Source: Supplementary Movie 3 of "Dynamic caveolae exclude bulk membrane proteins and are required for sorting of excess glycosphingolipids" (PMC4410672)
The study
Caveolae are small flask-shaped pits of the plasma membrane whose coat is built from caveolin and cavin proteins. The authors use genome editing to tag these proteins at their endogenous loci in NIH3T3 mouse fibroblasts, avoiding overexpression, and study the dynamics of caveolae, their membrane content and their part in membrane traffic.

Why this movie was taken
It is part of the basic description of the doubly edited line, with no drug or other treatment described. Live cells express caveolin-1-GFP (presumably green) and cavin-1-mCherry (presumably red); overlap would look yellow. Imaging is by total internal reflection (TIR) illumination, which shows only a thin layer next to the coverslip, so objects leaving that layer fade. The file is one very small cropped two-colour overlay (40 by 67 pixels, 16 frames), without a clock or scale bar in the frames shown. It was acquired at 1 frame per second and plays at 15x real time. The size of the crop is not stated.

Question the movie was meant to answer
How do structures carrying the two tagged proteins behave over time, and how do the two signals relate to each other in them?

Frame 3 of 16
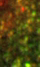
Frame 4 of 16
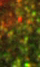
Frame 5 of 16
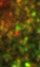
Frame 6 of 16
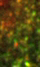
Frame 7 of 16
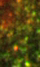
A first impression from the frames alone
One caveolar carrier runs and arrests with caveolin-1 and cavin-1 together, while nearly all other puncta stay put. Seen: one bright structure crosses much of the crop in about 5 s, creeps, then holds for about 5 s, while neighbours only jitter. Both proteins are displaced along its path from frame 5 and are superimposed at rest. Known: cavin-1 is a peripheral protein and could dissociate from membrane that leaves the surface. Inference: caveolar membrane can travel fast without shedding its cavin coat at endogenous expression levels. This is one carrier, and its budding and fusion are not visible.

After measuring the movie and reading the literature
Caveolar carrier travels with its coat protein
A single bright caveolar particle sprints about 4 micrometres in 4 seconds, slows and stops, carrying both caveolin-1 and its coat protein cavin-1, and the source paper shows and interprets this same particle in its Figure 2a.

What cannot be tested here comes first: this movie has no microtubule drug, no surface probe and no fusion marker, so detachment, motor and fusion stay unseen.

Most caveolae sit still in the plasma membrane. The first reader noticed one spot that ran down the crop, slowed and stopped, apparently carrying both caveolin-1 and its peripheral coat protein cavin-1.

The event is real (one carrier). Between frames 2 and 6 the cavin-1 spot moved about 42 pixels in steps of 6.6 to 13.7 pixels per second. It crept until frame 10 and then moved 0.4 pixel per frame or less. Neighbouring puncta never stepped more than 1.2 pixels and the field did not drift. With the scale bar of Figure 2a, peak speed is about 1.4 micrometres per second.

The colours separate while the spot moves, which might suggest two objects. Assuming green was recorded 0.30 s before red brings the tracks from 2.4 to 0.5 pixel apart. In 5 of 5 carriers measured in three movies, moving down, right or up, the best delay has green first (0.2 to 0.3 s), which a fixed misalignment cannot do. The three Movie 1 runs fit poorly and were chosen by eye; in one, red led in only 2 of 5 moving frames, and in another red was weak. In Movie 2, red led in 14 of 15 moving frames, but green was lost in frame 30. Sequential imaging is my inference; the Methods passages I read do not state it.

Caveolin-1 is marginal against noise in frames 2 to 4 and clear from frame 5. Cavin-1 signal does not fall, so there is no sign of coat shedding. The green-to-red ratio rises several-fold, which goes against constant composition, but neighbours vary over fourfold and red clips, so I cannot read it as recruitment.

The best explanation is a motile, cavin-bearing caveolar carrier (0.95 that both proteins ride this one). That it is free of the membrane is likely (0.8) but not shown.

This is the paper's own result. Figure 2a shows this carrier, movie frames 4 to 10, and the text reports both proteins in motile structures at the relative intensity of static ones, 5 to 10% motile, inferred to be vesicles. Figure 3 and Supplementary Figure 6 add cargo. PMC3531403 had already seen partial caveolin-1 and cavin-1 co-redistribution in intracellular vesicles.

What remains is small: a peak speed above the 0.5 micrometres per second quoted, and a stop with brightening that could be capture from deeper in the cell. Both rest on one event.

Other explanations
1) Two objects, red leading green. For: frames 5-6 look split; Movie 2 frame 30 is red only. Against: one delay explains the whole track, superposition at rest, same sign of delay in 5 of 5 carriers. 0.03.
2) Fixed channel misregistration. Against: static offset 0.25 px and lead follows travel direction. Below 0.01.
3) Cavin-rich carrier that gains caveolin-1 as it slows. For: green/red ratio rises 3-4 fold and green is marginal in frames 2-4. Against: green already travels with red at frame 5 at full speed; illumination, depth, blur, display scaling and red clipping also alter the ratio. 0.03-0.05.
4) Approach into the evanescent field as it stops. For: both signals brighten. Against: green rises far more than red, more than a wavelength difference alone should give (inference). Compatible with the main explanation; not separable.
5) Surface-connected caveola or cluster dragged laterally. For: nothing here shows detachment. Against: straight run at about 1.4 um/s while neighbours step under 1.2 px. 0.15-0.2.

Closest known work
Nearest: PMC4410672 (source, opened): same carrier, same conclusion. Left over: only the peak speed, arrest and colour delay, none of them a new biological result.
PMC3531403 (opened, passages): caveolin-1-GFP and cavin-1-mRFP partly redistribute together in intracellular vesicles after replating; nocodazole stops Cav1 vesicles; it cites kiss-and-run without coat disassembly. Differs: HeLa cells, tagged transgenes, adhesion treatment.
PMC7239661 (opened, passages): TIRF tracking of Cav1-mCherry; most caveolae stay associated with cavin1 after lipid treatment. Differs: no fast two-colour carrier run in the passages read.
PMC7939723 (opened, passages): review citing Shvets 2015 that only a portion of caveolae is motile.
PMC3903133 (not opened; abstract opening): membrane tension can flatten caveolae and release cavins; the opposite case, under stretch.

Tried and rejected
First tracking script failed, rerun as a check. Automatic linking in Movie 1 was rejected as a count: green 140 tracks against 97-107 in shuffled frames; red 17 against 2-5, but with repeated positions. Only runs looked at in a check were measured; of the five shown, the large slow one and the crowded one were not. Frame-by-frame delay in Movie 1 is irregular (2 of 5 moving frames in one run), so an earlier wording that red always leads was narrowed and replaced by the per-run fit. The 5-micron caption width of Movie 1 was not used for scale. The green/red rise was not read as recruitment. PMC3003328 could not be opened.

